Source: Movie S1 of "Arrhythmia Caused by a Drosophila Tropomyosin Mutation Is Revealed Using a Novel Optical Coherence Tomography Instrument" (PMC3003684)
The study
The authors build an optical coherence tomography (OCT) instrument to film the heart inside intact, living Drosophila larvae, and use it to compare control larvae with larvae mutant for a muscle Tropomyosin gene.

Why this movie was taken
It shows the control heart. The animal is a wandering third-instar larva, called wild type in the caption (the control strain is w1118), stuck ventral side down on double-sided tape. There is no dye or fluorescent marker: brightness is light scattered back by tissue, which differs from that of the surrounding fluid. Single en-face view, a plane along the length of the heart at one depth, chosen where the heart is widest; posterior is to the right. The heart is a tube one cell layer thick, leading forward into the narrower aorta, with three pairs of valve cells (ostia) along its sides. The movie speed is 5 frames per s; the system images at up to 5 Hz, close to the heart rate, so parts of each beat are missed. No clock or scale bar.

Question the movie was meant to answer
How does the heart wall move during beating, and where along the heart does each contraction begin and travel?

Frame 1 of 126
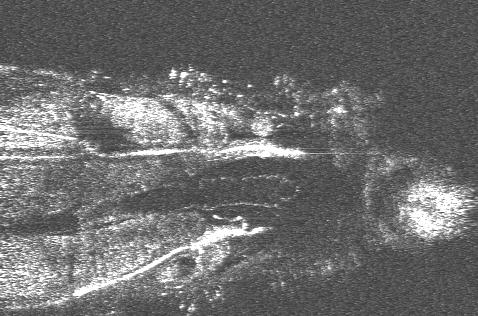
The larval heart is a blind-ended muscular tube, one cell thick, lying along the dorsal midline in an open body cavity. Hemolymph enters through the ostia as the tube relaxes, and actin-myosin shortening in its circular myofibrils then squeezes it forward into the aorta. Tropomyosin, on the thin filaments, helps gate that shortening, so this control animal sets the normal pattern of wall motion against which the mutant will be judged. The larval beat is known to be myogenic, so the question is where excitation starts and which way it spreads.

Here the posterior chamber is probably part-way through a beat, neither full nor empty. Two thin walls, traced by their scatter, stand clear of the flanking tissue with dark hemolymph on both sides of them, enclose a fluid-filled lumen and curve together at a rounded posterior end. Toward the head the lumen tapers and is interrupted by granular tissue, and a further dark stretch anteriorly may be the aorta. The intense lines on either side are probably the air-filled dorsal tracheal trunks, and the granular tissue beside them is probably fat body. The ostia cannot be identified with confidence, and one frame cannot tell whether the tube is contracting or refilling.

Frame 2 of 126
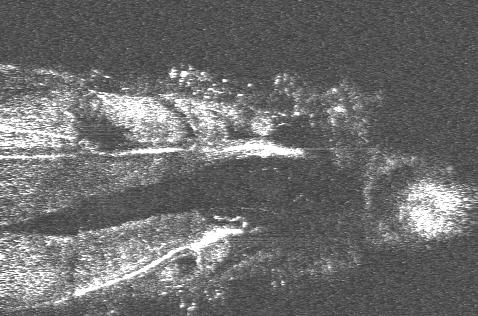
The heart has filled and opened wide along its whole visible length, probably because the circular muscle relaxed and the tube sprang back, drawing hemolymph in. The pinched, tissue-filled link of the last frame is now a continuous dark channel, and the granular tissue on both sides has been displaced outward. The tracheal trunks have hardly shifted, so this is heart movement rather than the larva wriggling.

Farther back, the two walls have spread almost to the flanking tissue. Only faint traces of them remain, but these lie about 40% farther apart than in the last frame, so the posterior heart has widened together with the front rather than contracting while the front fills. The wall probably loses contrast because it is stretched thin, moving quickly, or turned away from the beam. With about 0.2 s between frames, much or most of a beat may be missed, so the direction of travel remains open.

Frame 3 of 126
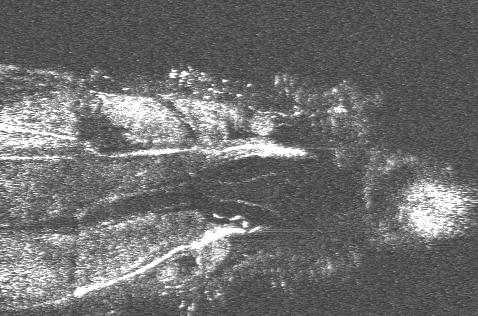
The heart has narrowed again, most simply because its circular myofibrils are shortening and expelling hemolymph, though this could also be a partly refilled state after a missed contraction. The forward channel is clearly thinner than in the last frame but still open, bordered by a traceable wall, and the granular tissue beside it, probably fat body, has moved back inward, as expected if it is mechanically coupled to the wall. The tracheal trunks stay nearly in place, so the larva's body is not being squeezed as a whole.

Farther back, short stretches of two thin walls have reappeared, standing inward from the flanking tissue with dark fluid, probably hemolymph, outside them. They diverge toward the posterior, so the lumen narrows to a waist in mid-chamber and is wider behind it. The tube therefore does not change width in step along its length. Everything changed within one frame interval, so the sampling cannot show which part moved first.

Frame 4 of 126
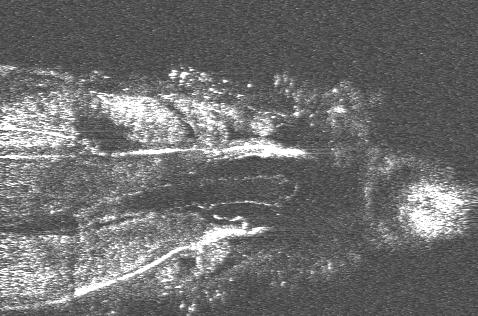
The heart has narrowed further at both ends of the chamber: the hind walls have drawn a little closer, and the passage toward the head, open a frame ago, has closed and filled with granular tissue. This fits shortening of circular muscle along much of the tube, though it could also be the start of refilling after a tighter phase that was missed. The wall is again traceable around its rounded posterior end, and the two sides, which diverged there in the last frame, now run nearly parallel. In mid-chamber the lumen is no narrower and perhaps a little wider, so the tube is not tightening evenly along its length. A thin dark cleft has opened between one wall and the flanking tissue, probably hemolymph drawn in as the muscle draws away from fat body.

Beyond the closed passage, the dark space of the probable aorta is broader than a frame ago, as if it holds hemolymph while the chamber behind is narrow. Its edge is abrupt and lines up with a boundary crossing the neighbouring tissue, so this edge may be a segment border or a scan or shadow effect. The pattern closely resembles frame 1, so the same phase of the beat has returned after three frames. Two phases from different beats would look the same as a travelling wave here.

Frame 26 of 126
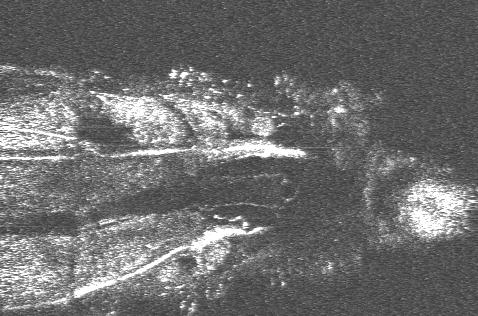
The heart is still cycling between filling and emptying with no lasting change in its resting shape, as expected of a myogenic tube whose muscle relaxes fully between contractions. Since frame 4 the forward passage has closed every third frame without a miss, and the wide state each time carried the walls out toward the flanking tissue. The narrow state drew them together along much of the chamber and emptied the forward stretch. Here the chamber is intermediate: its rounded posterior end is traceable, and the passage forward is a little less pinched than in frame 4.

The probable aorta is broad again, though it was narrower both late in the widest state and when the chamber was tightest. It therefore seems to fill out of step with the heart, perhaps as hemolymph arrives from behind. Its abrupt posterior edge stays at the same place while the walls move, so that edge is a fixed anatomical or scan boundary and not a contraction front. Because each beat is sampled so few times, the order of widths from frame to frame cannot establish direction.

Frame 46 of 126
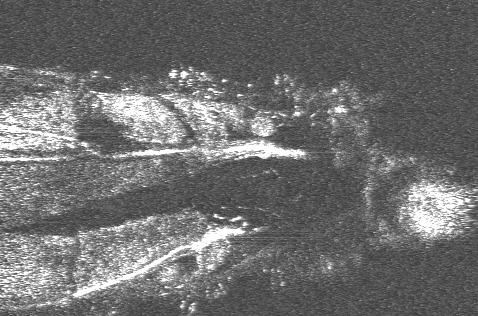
The heart is close to its filled phase, with its circular muscle probably relaxed and the tube held open, perhaps by elastic recoil and suspensory attachments. In other larvae, alary muscles and the matrix that ties them to the heart are known to keep the lumen open (PMC10822924). The passage pinched at frame 26 is now a smooth channel running from the wide chamber toward the head, and the granular tissue beside it has been carried outward. Short, faint remnants of the posterior walls lie farther apart than before, so the walls have spread in diastole.

The probable aorta has already thinned to a point while the chamber is still full; one frame earlier both were broad. The same offset recurs through these beats: the aorta is broad when the chamber is part-narrowed or at its widest, and thin late in the full state and at tightest narrowing. It thus follows the same rhythm with a steady phase difference. A pair of valve cells between heart and aorta is known to seal during filling and open during contraction (PMC13156796). The passage seen here does the reverse, closing when the tube narrows, so it is probably a contracting stretch of heart and not that valve.

The stroke keeps its amplitude. The site of origin and direction of travel remain unresolved.

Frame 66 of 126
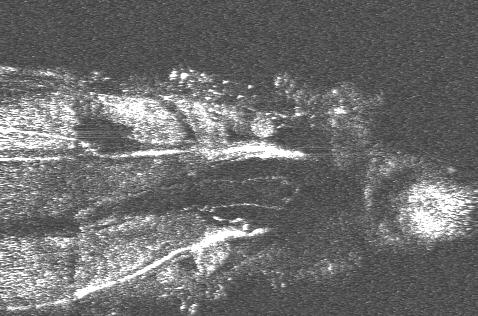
The heart is still beating steadily with its full range of motion, so its muscle keeps contracting and relaxing completely. It is now between full and tightest: the wall is traceable around the rounded posterior end, the mid-chamber is open, and the passage to the probable aorta is pinched, much as at frames 4 and 26. A thin dark cleft again separates the wall from the flanking tissue near that passage, probably hemolymph drawn in as the tube narrows; it is absent when the heart is full.

This shape came just after a tighter one with a mid-chamber waist and, three frames earlier, just before a wide one. It could therefore be refilling, or contracting if a turn of the beat was missed between frames. The passage has closed at intervals of three frames, occasionally four, which gives a beat of about 1.6 Hz, or about 3.4 Hz with its phases shown in reverse. In other intact larvae imaged by optical coherence microscopy, resting rates near 4.5 Hz are reported (PMC7324573, PMC4565115), which makes the faster value plausible without proving it. The probable aorta is again broad in this phase and thinner at tightest narrowing, keeping its offset from the chamber. The direction of travel stays unresolved.

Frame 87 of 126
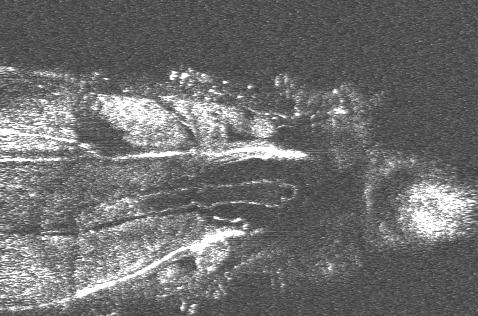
The heart is near full contraction, its circular myofibrils having squeezed much of the hemolymph out of it, presumably forward. The hind walls stand little more than half as far apart as when full, around a slender lumen that disappears toward the head, where granular tissue and perhaps collapsed wall take its place. The rounded posterior end stays almost where it was at frame 66, so the tube empties mainly by circumferential shortening, with little shortening along its length.

A dark cleft now runs forward outside the wall, beside the flanking tissue, much farther than at frame 66. Hemolymph probably fills this space as the tube shrinks. The cleft appears to line up with the thin remnant of the probable aorta, so that remnant may be partly outside the heart at this phase.

The heart was wide in the two frames just before this and narrow in the one before those, so relaxation and refilling still follow each stroke and amplitude is maintained. Origin and direction remain unresolved.

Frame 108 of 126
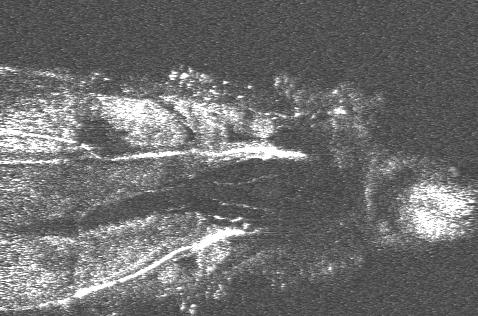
The heart is part-way between full and tightest, its circular muscle either well into shortening or just letting go. The forward stretch that had closed at frame 87 is again a smooth dark passage, bordered for part of its length by a faint wall line and with the outside cleft gone, so most of it is probably lumen. Farther back, short stretches of wall stand inward and diverge toward the posterior end, while the end itself is not traceable. The hind part is thus wider than mid-chamber, so filling or shortening differs along the tube.

This shape immediately follows the widest state, as frame 3 did, and closely resembles the state three frames earlier, though with a more open channel. The probable aorta is already thin, as it has been at this stage of earlier beats. The beat still recurs about every three frames, with phase drifting slightly, which fits a steady pacemaker.

Mid-chamber could be contracting ahead of the hind end, or the hind end could be refilling first; single frames cannot separate these. Nothing suggests weaker relaxation or a lasting change in resting shape.

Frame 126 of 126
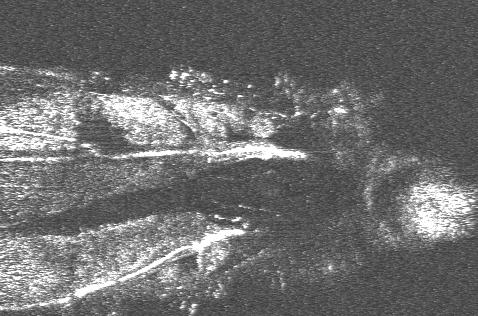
The heart ends the movie close to full, its circular muscle probably relaxed or just starting to shorten, and it has kept its full stroke to the last beat. The chamber leads into one smooth, broad channel toward the head, wider than at frame 108, and the granular tissue beside it is displaced outward. Only short, faint traces of the posterior wall remain, as expected when it has spread.

Two frames earlier the tube was narrow, with its rounded end traceable, and one frame later it was wide along its whole length. Refilling therefore took no more than about 0.2 s, probably helped by elastic recoil.

The probable aorta was broad one frame ago and has already begun to thin while the chamber stays wide, the same order as around frame 46. Its filling thus keeps a steady offset from the chamber's. The three-frame pattern persists, with a small phase drift toward a fuller state, which fits a regular myogenic rhythm. The movie shows strong, repeatable circumferential wall motion, but sampling this sparse does not by itself show where contraction starts or which way it travels.

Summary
The larval heart is a blind-ended tube whose circular myofibrils shorten to push hemolymph toward the aorta; it then relaxes and refills, a cycle known to be myogenic. At 5 frames per s, and assuming real-time playback, the movie covers about 25 s. The heart alternated between narrowed states, with thin walls standing inward and the forward passage closed (0 and 0.6 s; near its tightest at 17.2 s), and wide states, with a smooth channel reaching forward (0.2, 9.0 and 25.0 s). Granular flanking tissue, probably fat body, moved out and in with the tube, while the probable tracheal trunks hardly shifted, so the heart was moving rather than the whole larva. The passage closed 40 times, at intervals of three frames or, on three occasions, four. That gives 1.6 Hz, or 3.4 Hz if sampling reverses the phases. Resting rates near 4.5 Hz in other intact larvae (PMC7324573, PMC4565115) make the faster value plausible. The hind wall separation fell by about 45% in each stroke, as much at the end as at the start, and the heart never paused, unlike the mutant heart filmed for Movie S3.

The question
The movie answers this partly. It shows how the wall moves: the two sides draw together into a slender tube (frame 87), then spread toward the surrounding tissue (frames 46 and 126), with little lengthwise shortening. The forward stretch closes completely while the hind chamber keeps a lumen (frames 1 and 4). Because the rhythm is so regular, sorting the frames by phase gives one composite beat. In it, the mid-chamber and the hind end reach their tightest about a tenth of a beat apart, which makes the waist and diverging walls of frames 3 and 108. The probable aorta is widest about a sixth of a beat apart from the passage behind it. If the rate is 1.6 Hz, mid-chamber tightens before the hind end; if it is 3.4 Hz, the order reverses. The movie therefore shows that the tube does not contract all at once, but not where contraction begins or which way it travels.

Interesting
First, the closures stay on one steady rhythm for 25 s. This suggests a steady pacemaker, and I am sure of the regularity but not of the true rate. In the composite, if the rate is 1.6 Hz, narrowing is fast and refilling slow; if it is 3.4 Hz, narrowing is slow and refilling fast. Faster line-scan OCT at two positions would settle the rate, this asymmetry and the conduction direction.

Second, the rounded posterior end stays almost fixed whenever it can be traced (frames 1 to 124) while the sides move strongly; it cannot be followed when the heart is full. The end may be anchored by matrix or alary muscles, which fan onto the larval heart and help keep its lumen open (PMC10822924), or circular myofibrils may simply dominate. I am moderately sure of the immobility, less of the cause. Labelling myofibrils and Pericardin, or cutting attachments by laser, would test this.

Third, the forward passage opens when the tube is wide and closes when it is narrow, the opposite of the known valve between heart and aorta, which seals during filling (PMC13156796). It is probably contracting heart wall, with the valve farther forward or unresolved; my confidence is moderate. As it closes, a dark cleft opens clearly along only one side (frame 87), from unequal attachment to fat body or a tilted plane. Volumetric imaging with a valve-cell marker would separate these.

